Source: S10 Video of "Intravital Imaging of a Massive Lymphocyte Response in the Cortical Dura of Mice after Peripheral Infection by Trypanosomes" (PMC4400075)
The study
The authors use two-photon microscopy through the thinned, unopened skull of living, anaesthetised C57BL/6 reporter mice to film immune cells and parasites in the meninges and superficial cortex, with and without infection by Trypanosoma brucei brucei, and to measure cell numbers, movements and contacts.

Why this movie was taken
It is the uninfected baseline for T cell behaviour in the cortical meninges. T cells express a fluorescent protein under the human CD2 promoter (red here, probably DsRed). Green is dextran-fluorescein injected into a tail vein to label blood plasma and so show the vessels. Single panel; according to the matching figure, a Z-stack 30 µm deep was acquired at each time point. White spots appear to be tracking-software markers on detected cells, and the thin coloured line is a software track coloured by time (bar at lower right, blue early to white late); neither is tissue. The clock runs from 0 to 20 min 27 s over 53 frames, about 24 s apart. Frame width 345 µm; scale bar 50 µm.

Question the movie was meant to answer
How do T cells in the meninges of an uninfected mouse behave over time, and where are they relative to blood vessels?

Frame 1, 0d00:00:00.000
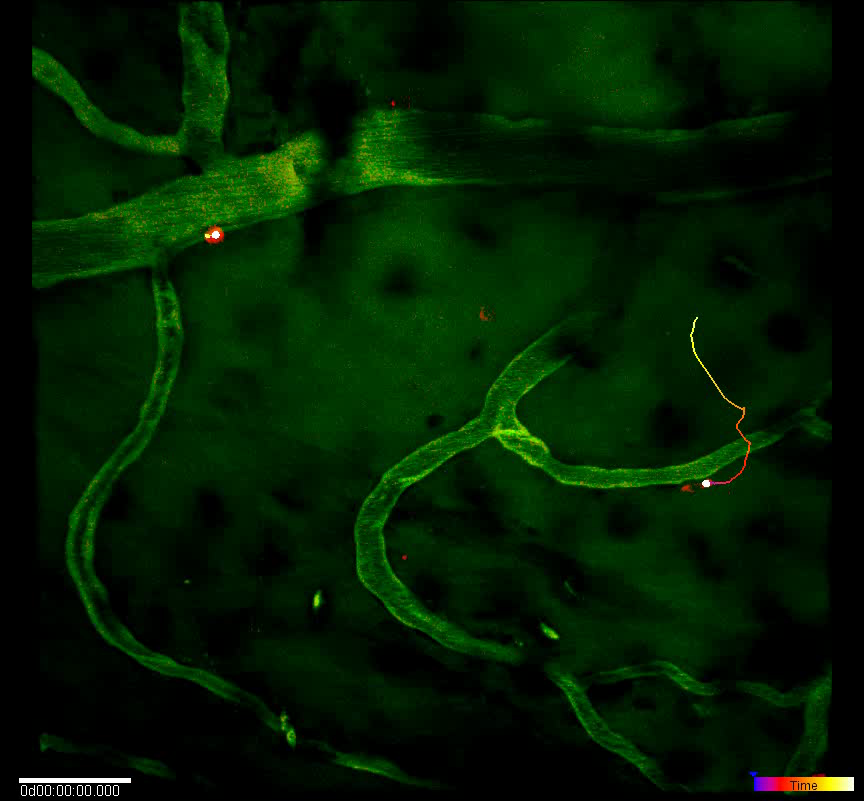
These are the cranial meninges of a healthy mouse, where T cells, reported by fluorescent protein under the CD2 promoter, share a thin space with blood vessels. Dextran-fluorescein marks the plasma. It fills a trunk roughly 30 µm wide and narrower branches of about 8–12 µm, and fine streaks along their lumens probably come from red cells, which exclude the dye, passing during the scan. The vessels have sharp edges, but the tissue between them also glows, at about half the plasma's brightness or more. Vessels of the dura, the outer meningeal layer, are relatively leaky (PMC5595162), so dye may already lie between its cells, though autofluorescence could contribute.

In other work, small numbers of T cells patrol uninfected meninges, crawling through connective tissue in search of antigen. This recording asks how they move, and how closely they keep to vessels, before trypanosomes arrive.

T cells are sparse now. One rounded cell sits against the trunk's wall, another lies beside a smaller branch, and a fainter signal between vessels may be a third. Two reporter specks only 2–3 µm across, one along the trunk and one by a vessel bend, look too small to be whole cells; similar spots of unknown origin occur in these reporter mice (PMC5595162). Because the view collapses 30 µm of depth, proximity cannot prove wall contact or distinguish perivascular from luminal cells. The track beside the branch already displays that cell's later path.

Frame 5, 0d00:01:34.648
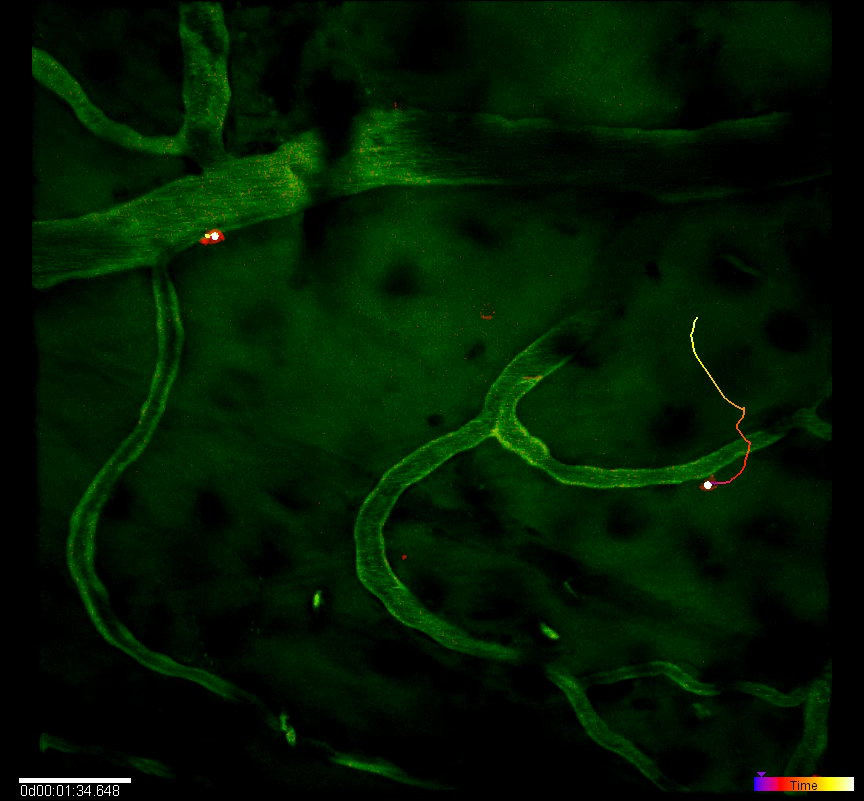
The T cell beside the small branch is changing shape more than it is travelling. Its reporter signal first extends to one side of the tracking marker, away from the coming path, then gathers around the marker by 1 min 35 s. It has probably drawn in its rear, as crawling T cells do when actomyosin contraction pulls the trailing end forward. The cell stays close to the vessel.

The trunk-side T cell holds its place but becomes less round, extending a short lobe along the wall. It could be probing its surroundings, and staying put in a vessel with flowing blood suggests adhesion if it is luminal, or residence in tissue if it is perivascular. The faint third cell shifts by less than 2 µm.

Other cells are moving that carry no reporter. A dark body about 10 µm across travels roughly 15 µm between 24 s and 1 min 35 s (about 13 µm/min) through tissue between the forked branch and the trunk, while its surroundings keep still. It is probably an unlabelled leukocyte excluding the tissue glow. A second dark body nearby moves only about 4 µm.

A thin reporter streak appears inside the forked branch only in the latest frame. It may be a T cell swept past by blood during the scan, though one appearance cannot rule out noise.

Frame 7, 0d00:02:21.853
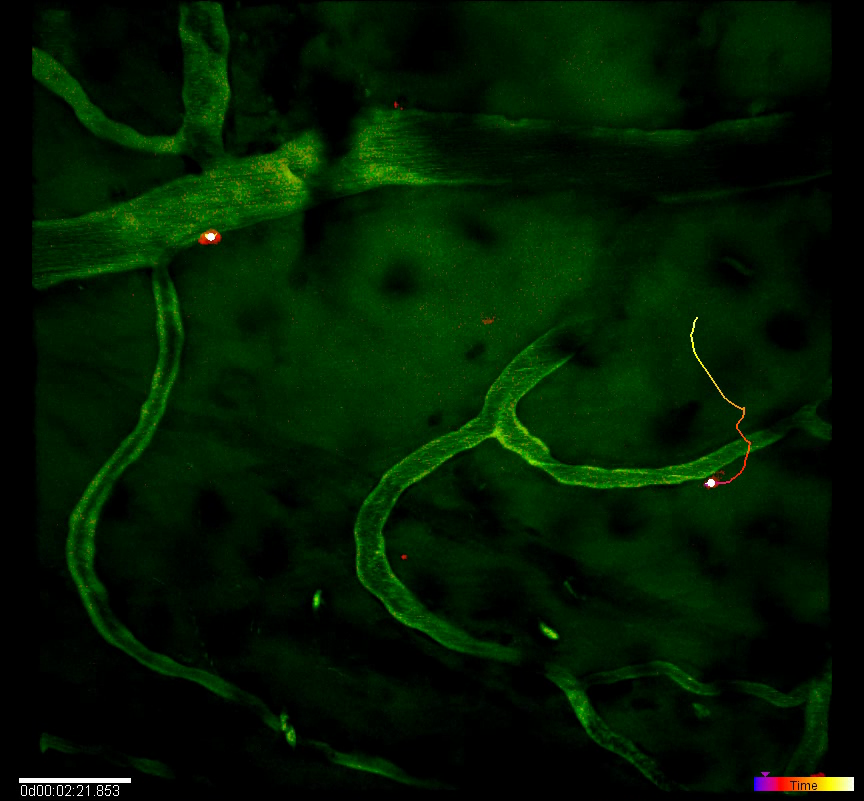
The branch-side T cell is beginning to polarise toward the small branch. Faint reporter signal now extends from the tracking marker toward the wall, where earlier it trailed on the other side, and the marker has advanced only about 2 µm in 47 s. This is probably an actin-driven leading edge forming before the body follows, though the signal is dim and a shift in depth could mimic it.

The trunk-side T cell is compact again. Its centre has moved about 2 µm toward the earlier lobe, so it may have pulled itself slightly along the wall, but so small a step could equally be shape change in a cell that stays anchored.

Both dark, unlabelled bodies have faded from view, so they probably left the imaged depth. The streak in the forked branch was gone by the next scan, which fits a cell carried by flow. Weaker grainy reporter signal at the fork and in the trunk has been present in most scans, where plasma is brightest, and is more likely bleed-through from the dye. Vessel edges stay sharp.

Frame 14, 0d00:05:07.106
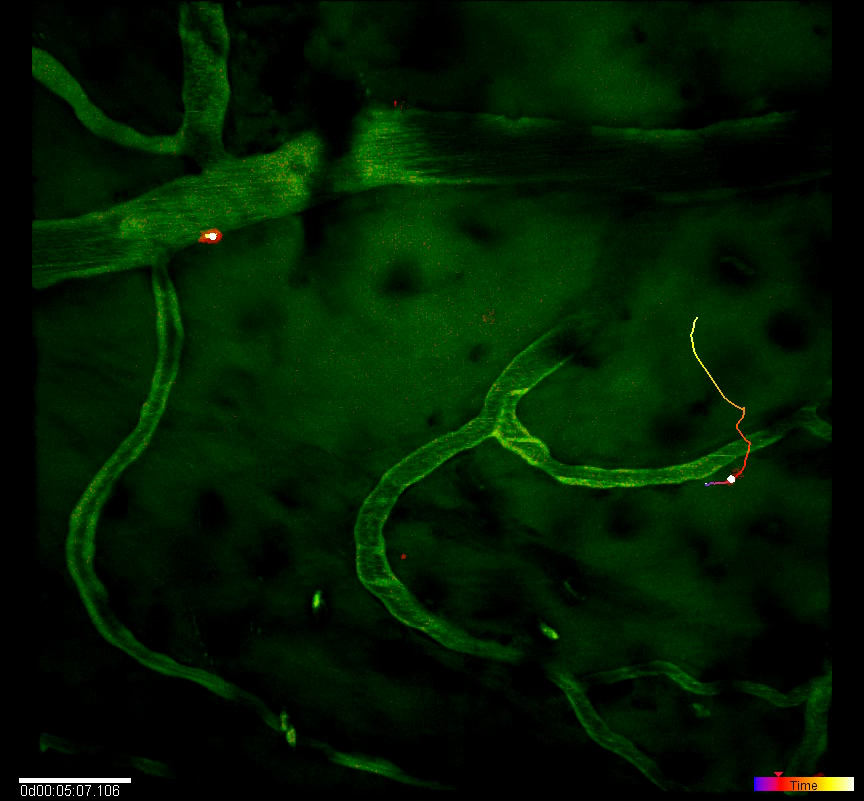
The branch-side T cell has moved from probing to slow crawling. Its centre advanced about 9 µm, but unevenly: it crept roughly 3 µm until about 3 min 56 s, covered about 5 µm by 4 min 43 s (near 7 µm/min), then slowed and began turning toward the vessel. Reporter signal repeatedly lies ahead of the tracking marker, which supports the earlier idea that the front extends before the body follows, probably by actin growth ahead and contraction behind. So far it has travelled mainly alongside the small branch, just outside the dye-filled lumen in projection, which suggests crawling in tissue rather than carriage by blood.

The trunk-side T cell remains anchored while short lobes come and go along the wall, so it changes shape without migrating. The faint third cell dims and becomes grainy without shifting, which could mean a small change in depth rather than departure or death.

A dark, unlabelled body comes into view between the vessels at about 3 min 33 s, pauses until about 4 min 20 s, then fades to a thin trace toward a large dark gap in the tissue glow. It may be stretching into a run, or changing depth. Vessel edges stay sharp.

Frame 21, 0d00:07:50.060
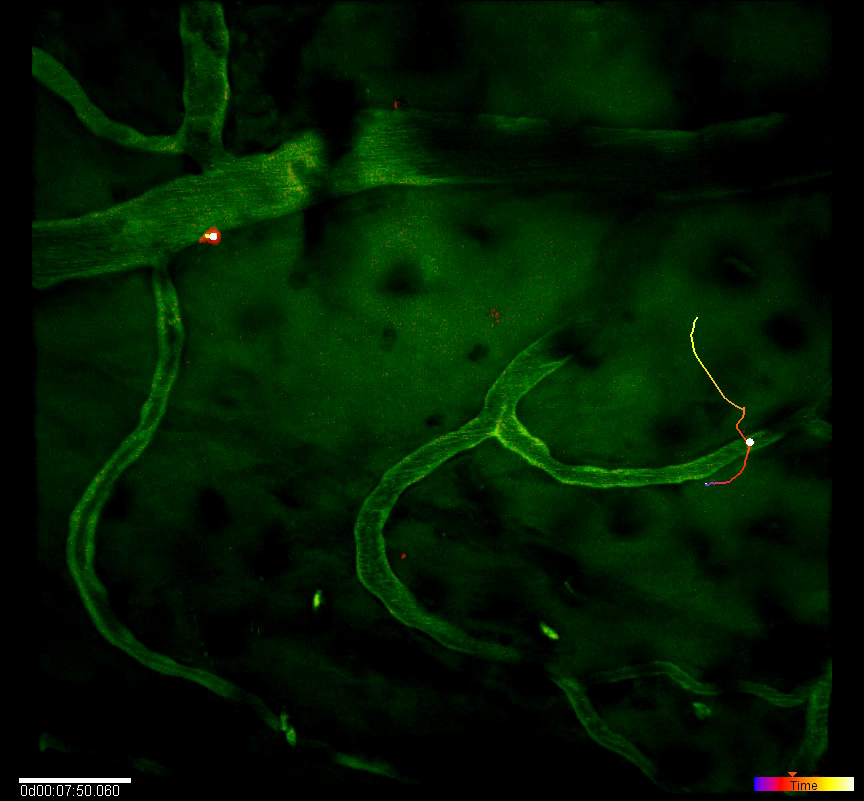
The branch-side T cell has switched from slow crawling to directed migration and is now crossing the small branch. It advanced only about 5 µm by 6 min 17 s, with a near halt at the end, then covered roughly 15 µm in 93 s (about 10 µm/min). Alternating pauses and runs are typical of T cells searching tissue elsewhere. Its path cuts steeply across the vessel rather than following flow, so it is probably passing above or below the branch in connective tissue, although the projection cannot show which. The tracking marker now hides most of the dim cell.

The trunk-side T cell is still anchored, retracting and re-extending its lobe. The faint third cell may have crept about 3 µm, so it may not be fully stationary.

A dark, unlabelled body reaches the large dark gap between vessels at about 5 min 30 s, merges with its outline and emerges on another side by 6 min 40 s, stretching and rounding as it goes. It covers about 34 µm net in 141 s (near 15 µm/min), so it is probably a migrating leukocyte passing over or under the gap, and faster than the T cell. Beyond the small branch, a second dark body with changing projections creeps about 6 µm.

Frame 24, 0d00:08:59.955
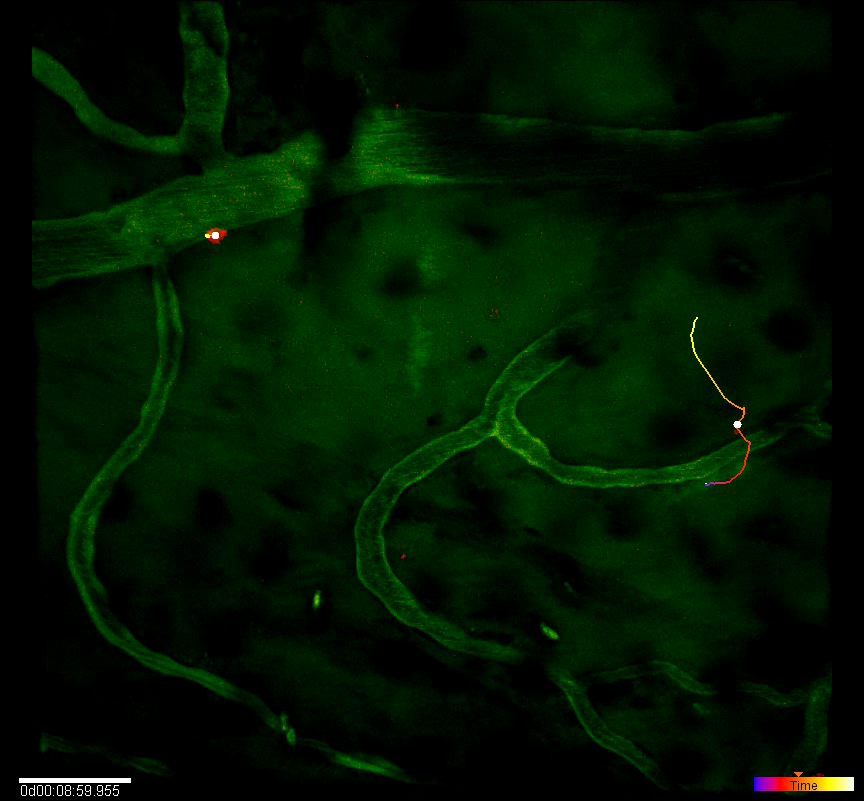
The branch-side T cell has finished crossing the small branch and is moving away from it into the surrounding tissue. It advanced about 10 µm in 70 s, mostly in a single run of about 6–7 µm between 8 min 13 s and 8 min 37 s (near 17 µm/min), with about 2 µm on either side. Crossing without being carried along makes transport by flow unlikely, and probably reflects interstitial crawling. Reporter signal now trails the tracking marker on the vessel side, consistent with a rear yet to retract.

The trunk-side T cell withdraws its lobe, rounds up, then extends one along the wall in the opposite direction. It has repolarised without leaving its site.

The dark body that passed the large gap keeps crawling, about 14 µm in 70 s, but curves by roughly 35° and grows fainter. Steady steps, a turn and unmoving surroundings strengthen the case for an unlabelled motile cell.

A hazy dye-channel streak between trunk and branch, which flickered during the previous minute, shows again in the last three scans. It is finely banded across its width, like the flowing lumens nearby. It is therefore more likely a vessel brushing the edge of the imaged depth than local leakage.

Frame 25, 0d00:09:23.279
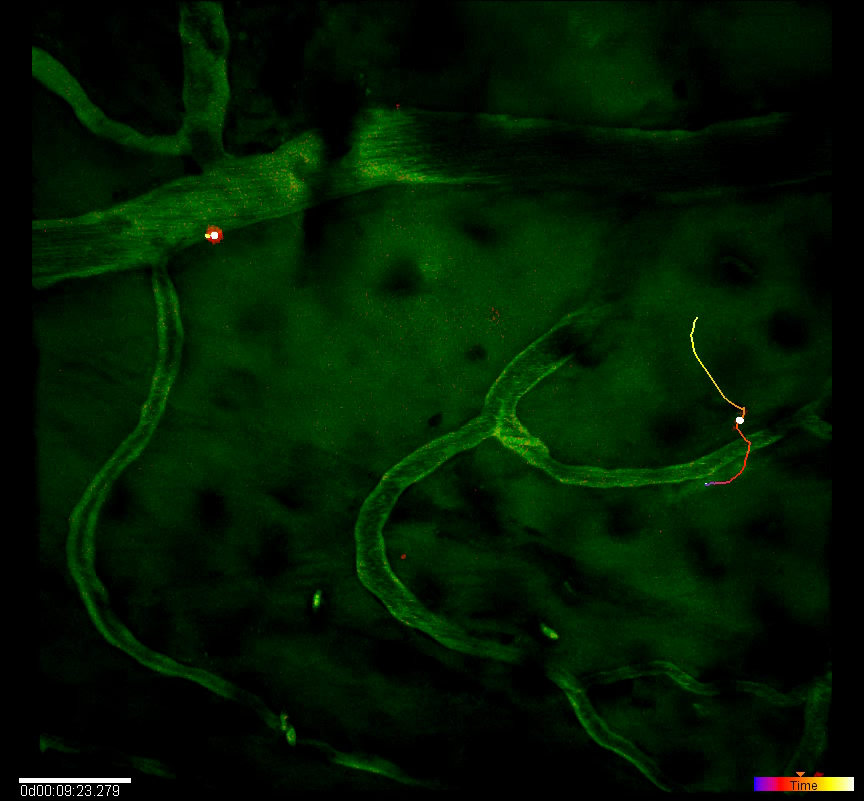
The branch-side T cell is slowing after its run, still moving away from the small branch. Its centre advanced only about 2 µm in 23 s (near 6 µm/min, against about 17 µm/min at its fastest). Faint reporter signal still trails on the vessel side of the marker, so the rear is probably being drawn up behind a body that has moved little. A brief slowdown like this could precede a change of direction, as the actin front reorganises.

The trunk-side T cell has withdrawn its latest lobe and is compact again, without leaving the wall, so that extension was another probe and not the start of migration. The faint third cell stays in place.

The migrating dark body has almost vanished, leaving a faint trace along its heading, so it has probably crawled out of the imaged depth. Most of the hazy dye-channel streak has gone in the same scan, though a patch beside the large dark gap remains. Loss this fast favours a shift in depth over leakage, and such a shift could also have helped hide the dark body. Brighter dye at the fork stays inside the lumen and probably reflects passing plasma and red cells.

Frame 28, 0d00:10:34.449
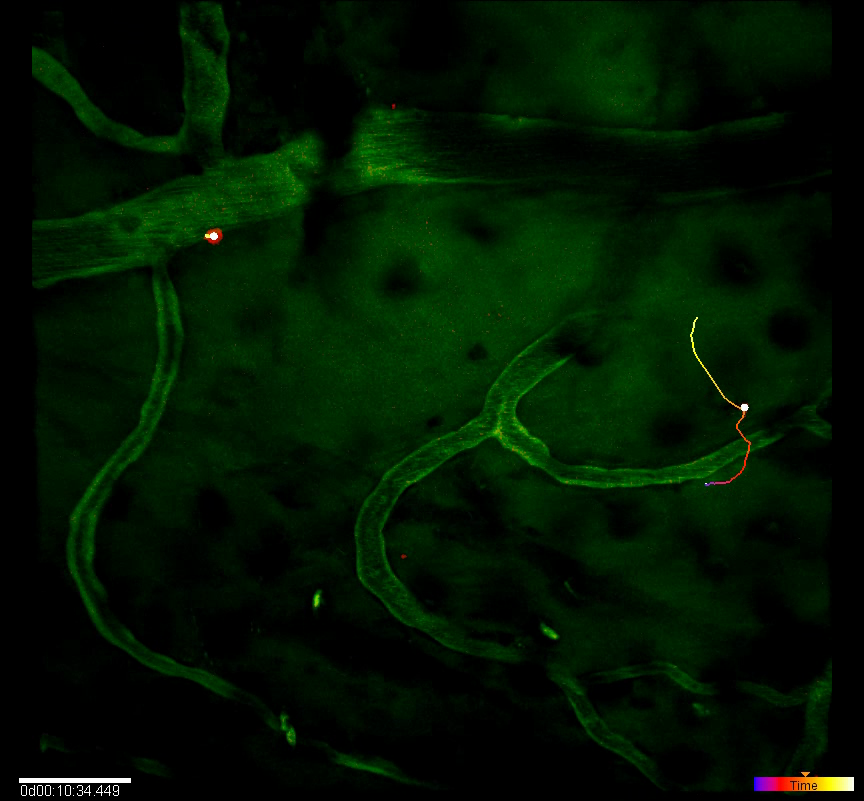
The branch-side T cell has kept crawling slowly away from the small branch instead of stopping. It advanced about 6 µm in 71 s, in steps of roughly 2 to 3 µm (about 5 to 7 µm/min). Its dim reporter signal, which had trailed on the vessel side, appeared ahead of the tracking marker by 9 min 47 s, and by 10 min 11 s lay mostly there. This fits the rear being drawn in while a new front forms, probably by actin growth, before the body caught up. The slowdown therefore looks like reorganisation rather than arrest; no sharp turn has occurred yet.

The cell now lies within about 9 µm of the slowly creeping dark body beyond the branch, so the two may be touching in projection. A contact could slow a T cell, but T cells also pause spontaneously without any contact (PMC5747518).

The trunk-side T cell stays compact against the wall, so its residence outlasts its bouts of probing. The faint third cell has nearly faded at the same site, and with no visible path of departure, a depth change is likelier than migration.

The hazy streak stays absent except for its patch beside the large dark gap, which flickers, and vessel edges remain sharp.

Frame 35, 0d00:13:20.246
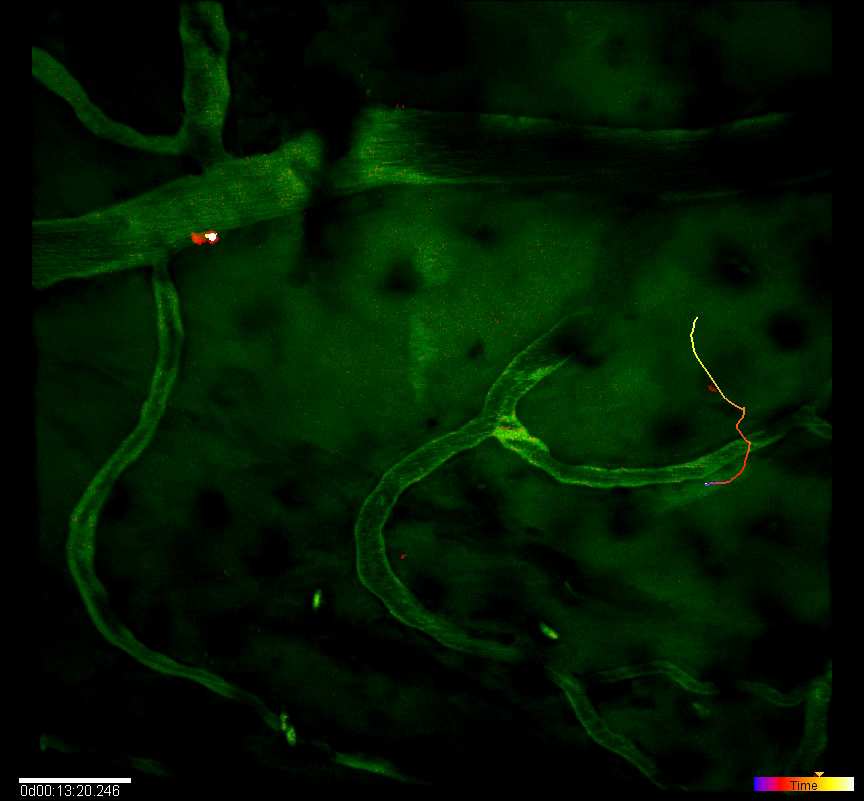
The branch-side T cell has made the turn its slowdown hinted at, and is now migrating again. It barely moved until about 10 min 58 s, then pivoted through nearly a right angle, veering toward the trunk's side of the field while still leaving the small branch. It covered about 17 µm overall (near 6 µm/min), including about 5 µm in the final 24 s. This pause, turn and run fits a new actin front replacing the old one. The cell turns beside the slow dark body and overlaps it in projection until about 12 min 56 s, so it may have brushed past an unlabelled cell, but depth could separate them.

The trunk-side T cell, compact apart from a brief opposite lobe at 11 min 21 s, extends a sustained lobe along the wall toward a side branch, stretching to about 12 µm while its main body hardly shifts. It may be starting to crawl, or only probing longer.

Another dark body appears near the trunk at about 11 min 45 s and moves about 18 µm in 94 s (near 12 µm/min), so unlabelled cells are patrolling too.

The third cell's grainy signal strengthens slightly at its old site, supporting depth change over departure. The hazy dye streak comes and goes between scans, and a patch beside the small branch also shows, which fits depth shifts better than leakage.

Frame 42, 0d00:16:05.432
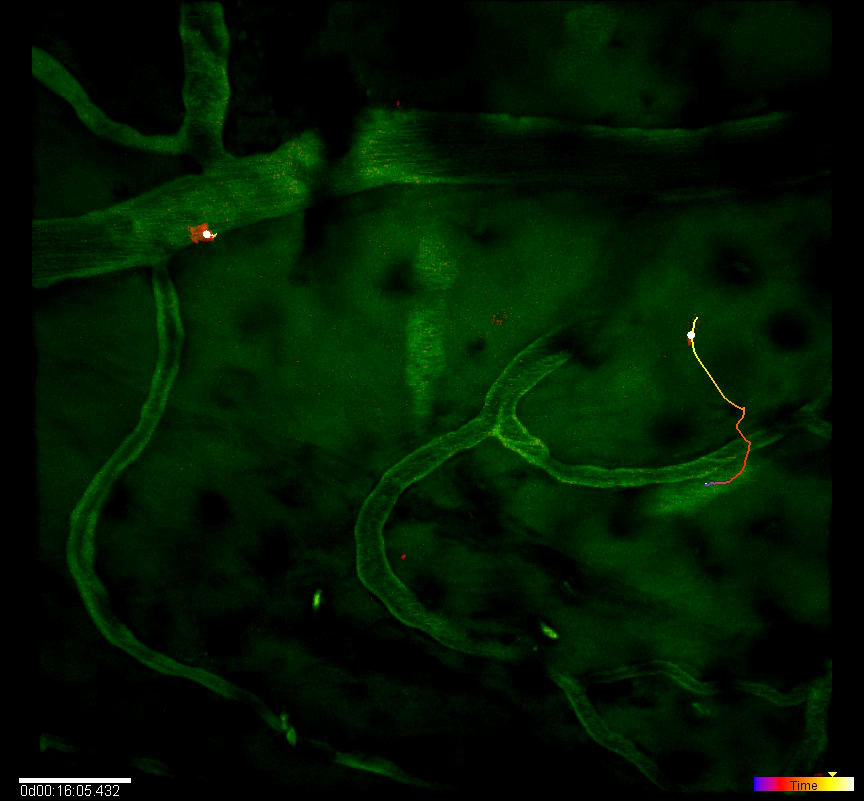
The branch-side T cell runs on, away from the small branch and into the tissue between vessels, curving back partway toward its earlier heading. It covered about 25 µm net in 165 s (near 9 µm/min): a fairly steady advance, only about 2 µm just before 15 min 42 s, then about 7 µm in the last 24 s (near 18 µm/min). The tracker skipped the cell until 15 min 18 s, and its reporter signal strays a few µm from the straight track drawn across that gap. Now some 50 µm from the branch in projection, the cell evidently patrols without holding to a vessel.

The trunk-side T cell drew its lobe in by 14 min 8 s, then extended a broader one on the same side by 15 min 18 s. Its main body shifted less than 3 µm, so the earlier sustained lobe was another probe, not the start of crawling.

The hazy dye streak is now steadier, brighter and wider, with straight edges and fine banding like flow in a lumen, so it is probably a vessel entering the imaged depth, not leakage. A reporter streak inside the forked branch at 14 min 55 s lasts one scan, again consistent with carriage by blood or bleed-through.

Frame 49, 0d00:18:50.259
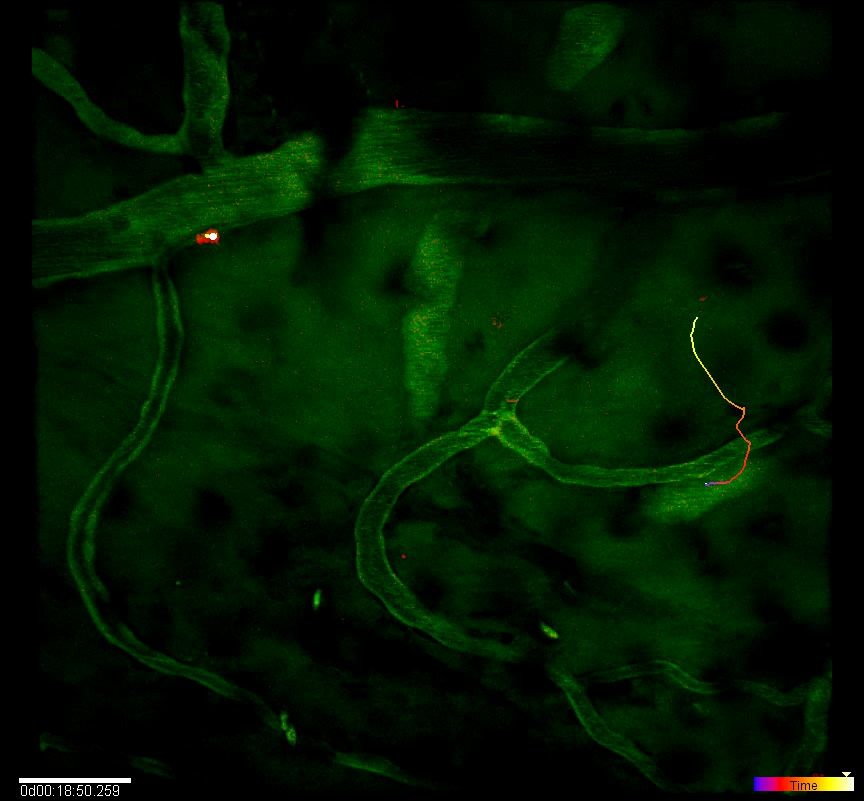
The branch-side T cell keeps patrolling away from the small branch, then slows and nearly fades from view. It advances about 9 µm by 17 min 16 s (near 8 µm/min) and curves gently. By 18 min 3 s its reporter signal lies another 7 µm or so beyond the end of the track, then shifts no more than about 2 µm per scan while shrinking. The track's end therefore marks lost detection, not arrest or death. The cell has probably moved toward the edge of the imaged depth.

Tissue drift in depth could contribute, because the hazy streak and the patch beside the small branch brighten together while structures keep their lateral positions. This again favours a depth shift over leakage.

The trunk-side T cell holds its broad lobe until about 18 min 3 s, then narrows along the wall. Its centre shifts about 3 µm away from the side branch, so it remains resident. The faint third cell stays put, and a dark body beside it, present since the start, becomes two-lobed.

Brief reporter streaks inside the trunk and forked branch each last one scan, still consistent with carriage by blood or with bleed-through. At 17 min 39 s the long side branch fills evenly with dye for one scan, probably plasma with few red cells.

